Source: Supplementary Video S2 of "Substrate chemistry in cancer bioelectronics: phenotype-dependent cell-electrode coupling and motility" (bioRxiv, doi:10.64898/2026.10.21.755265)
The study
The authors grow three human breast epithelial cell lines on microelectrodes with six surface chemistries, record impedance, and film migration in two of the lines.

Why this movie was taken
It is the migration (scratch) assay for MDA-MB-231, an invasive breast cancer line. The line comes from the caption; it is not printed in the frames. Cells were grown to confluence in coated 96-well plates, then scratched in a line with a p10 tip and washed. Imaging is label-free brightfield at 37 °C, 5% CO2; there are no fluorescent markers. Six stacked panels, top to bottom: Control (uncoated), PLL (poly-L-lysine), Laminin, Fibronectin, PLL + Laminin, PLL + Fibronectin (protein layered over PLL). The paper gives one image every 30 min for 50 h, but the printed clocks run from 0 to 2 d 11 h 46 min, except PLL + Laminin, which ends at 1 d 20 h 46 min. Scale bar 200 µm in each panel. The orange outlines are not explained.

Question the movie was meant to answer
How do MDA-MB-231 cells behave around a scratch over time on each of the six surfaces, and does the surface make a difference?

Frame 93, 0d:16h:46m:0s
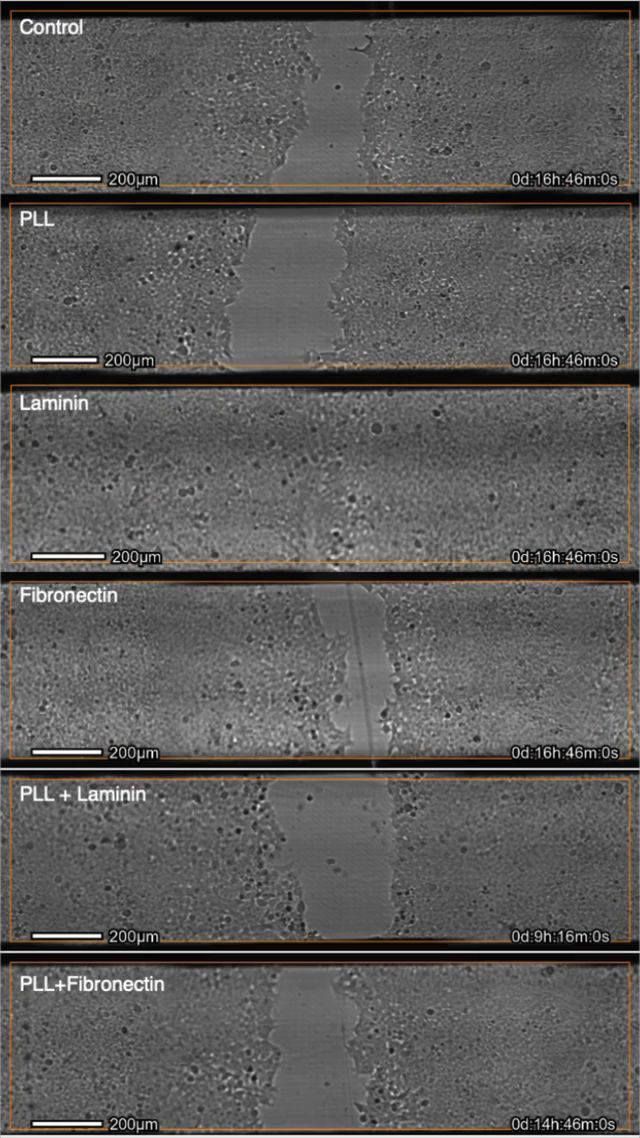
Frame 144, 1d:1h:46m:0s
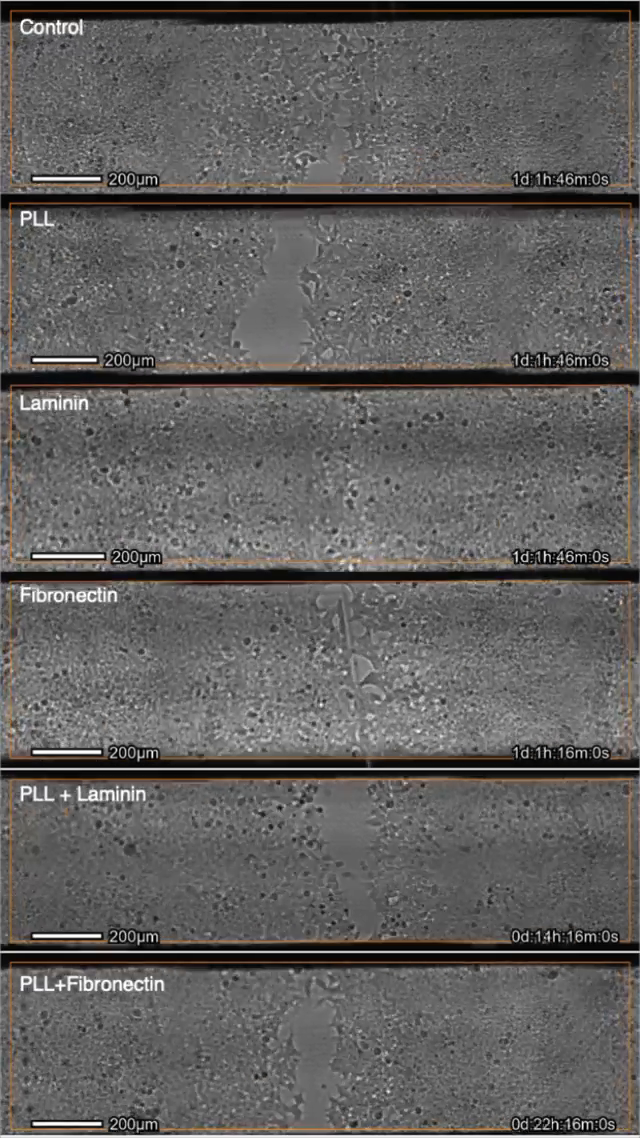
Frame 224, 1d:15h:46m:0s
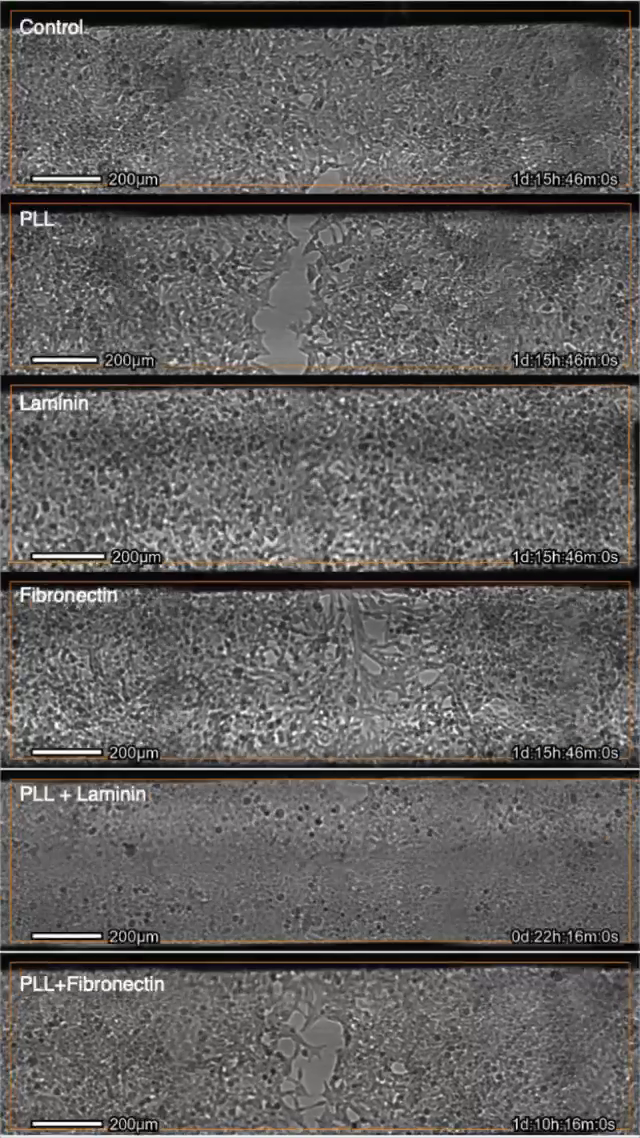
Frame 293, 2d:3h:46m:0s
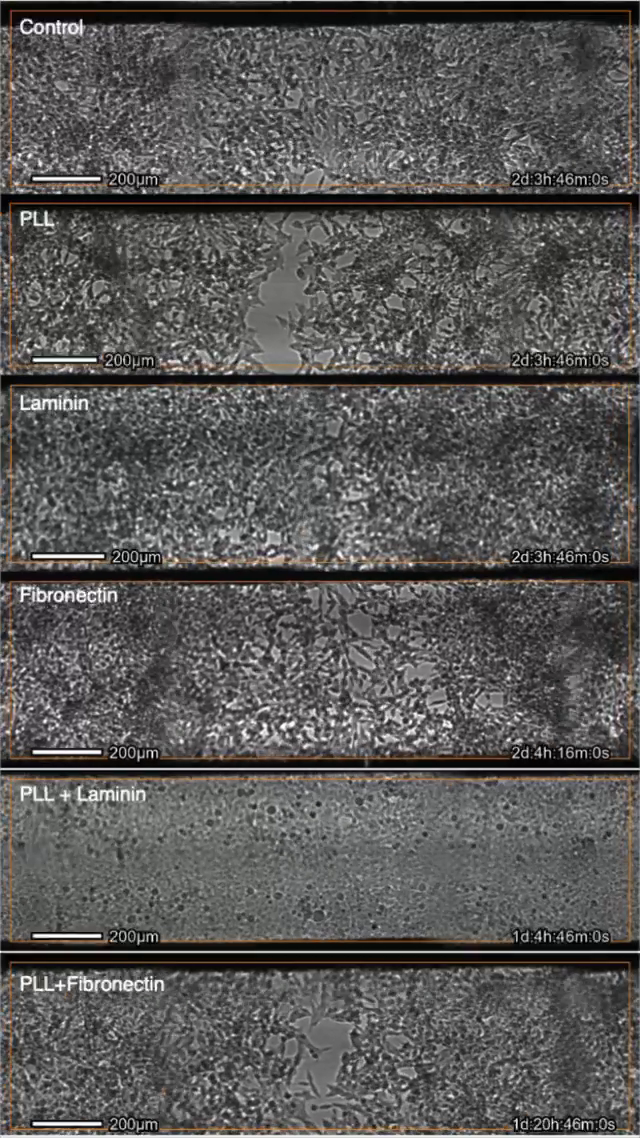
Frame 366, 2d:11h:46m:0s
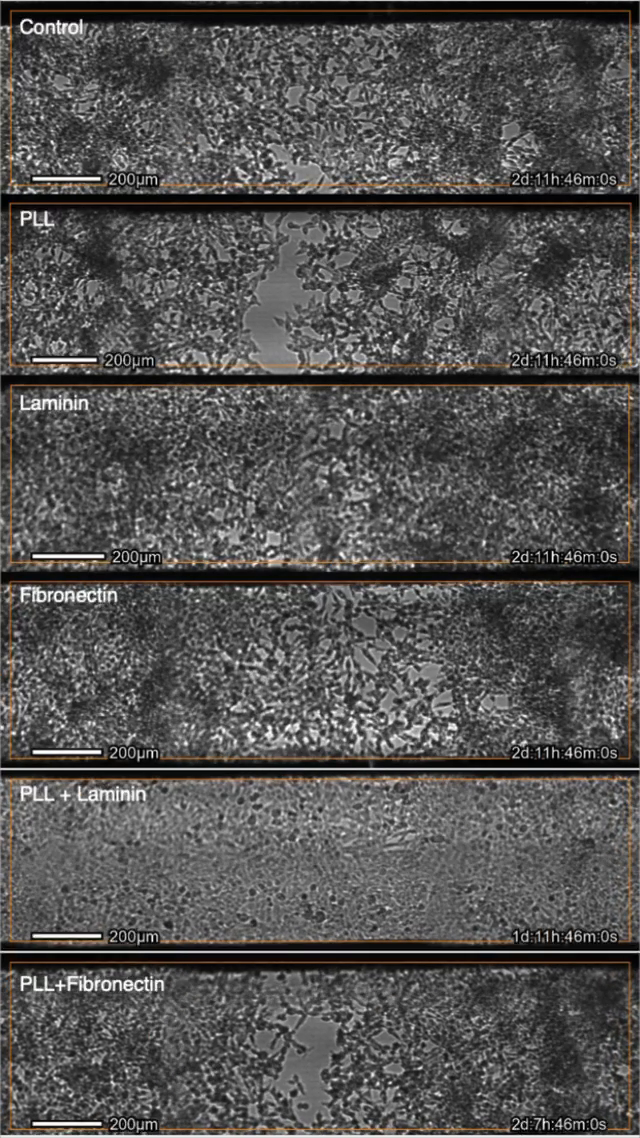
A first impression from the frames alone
Thinning concentrates in the scratch-influenced strip while cells far behind stay or become compact. Seen in the frames: from about frame 222, holes and coarse mesh on Fibronectin cluster in and beside the old gap. Dark, compact zones become distinct several hundred µm behind the original margins, clearest from about frame 248. The kymograph through the right-hand part of this panel also darkens late, though in steps that suggest some focus or brightness change. Inference: migration may spread a limited number of cells over the gap and leave a density deficit that division does not repay, so that strip tears first while distant cells do not redistribute. Closure would then be a loan from nearby cells. A simple ageing culture would be expected to loosen everywhere.

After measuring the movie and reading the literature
Closed scratches reopen mostly where they were cut
In one film of MDA-MB-231 breast cancer cells, a scratch on fibronectin that had filled in became peppered with small bare patches by about 60 hours, with roughly four times as much bare area inside the old scratch as outside it; two of the other five surfaces showed a weaker version, and the cause was not tested.

First, what could not be tested: there is no nuclear label, no unscratched well of the same age, and no gap made without scraping the surface. So the pattern below is measured, but its cause is not.

On fibronectin the MDA-MB-231 sheet fills most of the scratch within about a day, then opens small bare patches. At the end 12.5% of the old gap is bare, against 1.8% and 4.6% on the two flanks; 35 of 48 holes lie inside it, on 0.39 of the area. The excess holds at all 8 threshold settings and in all 3 row thirds. Inside, bare area rises from 5.1% to 12.7% while outside stays at 2-4%. Texture is coarser inside too. Some patches open over cells.

The pattern is clear in 3 of 6 panels: Fibronectin, Laminin and PLL+Fibronectin. Laminin is the weakest of these: its hole count alone is not significant (17 of 38), its spot density shows no consistent deficit, and the excess was missing at two intermediate frames. Control and PLL loosen on both flanks, and a blind window does not find the PLL gap. PLL+Laminin has too few holes, and its recording ends 15 h earlier.

Two parts of the first reading fail. Bare patches drop off at the old margin rather than continuing beside it. And distant zones are not shown to become compact: all panels darken or gain contrast.

The best account is that refilling cells are sparser and more spread, and a late, culture-wide contraction opens that strip first. Against the 'loan' version, the donor strip is hardly thinned and wider gaps do not show stronger contrast. Motion during closure was largest near the margin, but the far field is too noisy to say that distant cells stayed still. A coating damaged by the tip remains a serious rival: the three clear panels all carry protein, although PLL+Laminin does too.

The paper does not report this. Fig. 5b stays flat after closure, and the analysis discards patches below 2,000 um2 and stops at 50 h. Fig. 2a shows that unscratched cells on some coatings can be patchy at 24 h, a caution. The MCF10A movie does not test the effect. The nearest paper opened already follows density in scratches of this same line, so what is new is only the late, gap-aligned reopening.

The decisive test is nuclear density against distance from the cut, with unscratched wells and gaps made by a removable insert.

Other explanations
1. Tip damage or removal of coating, so cells in the track hold on less well (about 30%). For: the drop at the old margin; the three clear panels all carry protein; a line is visible in the FN gap from frame 1. Against: PLL+L, also protein-coated, shows almost nothing by its end at 44.8 h, and uncoated Control has a slight excess. Not tested; not excluded.
2. General ageing, medium exhaustion or overgrowth alone (about 10%). For: Control and PLL open holes on both flanks; contrast rises in all 6 panels. Against: alone it does not predict the gap-aligned contrast on FN. It may be the trigger in the best account.
3. Position in the well, light or focus (about 10%). For: gaps lie near field centre; the darkening is shared; the bottom rows are bright. Against: local normalisation, all 3 FN row thirds agree, and true-gap windows beat field-centred ones, modestly (FN 9.4 against 7.0 points, Laminin 4.6 against 3.1, PLL+FN 6.0 against 5.3).
4. Never filled rather than reopened (about 5% as main cause on FN). True of the large residual gaps on PLL and PLL+FN and of a few FN patches; not of those seen to open over cells.

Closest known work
Nearest: PMC12578354 (opened). MDA-MB-231 scratch assays with a nuclear label over 48 h, density fields fitted with diffusion and density-limited growth. Same line and assay; treats density rather than area. In the parts read, no late holes and no comparison of surfaces.
PMC4506581 (opened): PC-3 scratch assays; area closure does not separate migration from proliferation. Same argument about closure area, different line, no reopening in the parts read.
PMC13469578 (opened): model of spontaneous persistent holes in monolayers from collective motion. Same outcome, different cause, no scratch.
PMC4185435 (listing only, not opened): pair density dynamics in scratch assays.
Left as new: late, gap-aligned bare patches after area closure, in 3 of 6 panels. That density lags behind closure is expected from the known models.

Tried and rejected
A low-SD hole detector missed many visible late holes and flagged blurred intact sheet in PLL+L; replaced. A global intensity threshold agreed in direction but is confounded by light. Frames before about 170 have too little contrast to compare with late ones. The first motion script failed; its replacement is noise-limited far from the gap. Darkening was rejected as a measure of compaction. Column texture in S1 gave no usable test. Cell counting is impossible without nuclei.

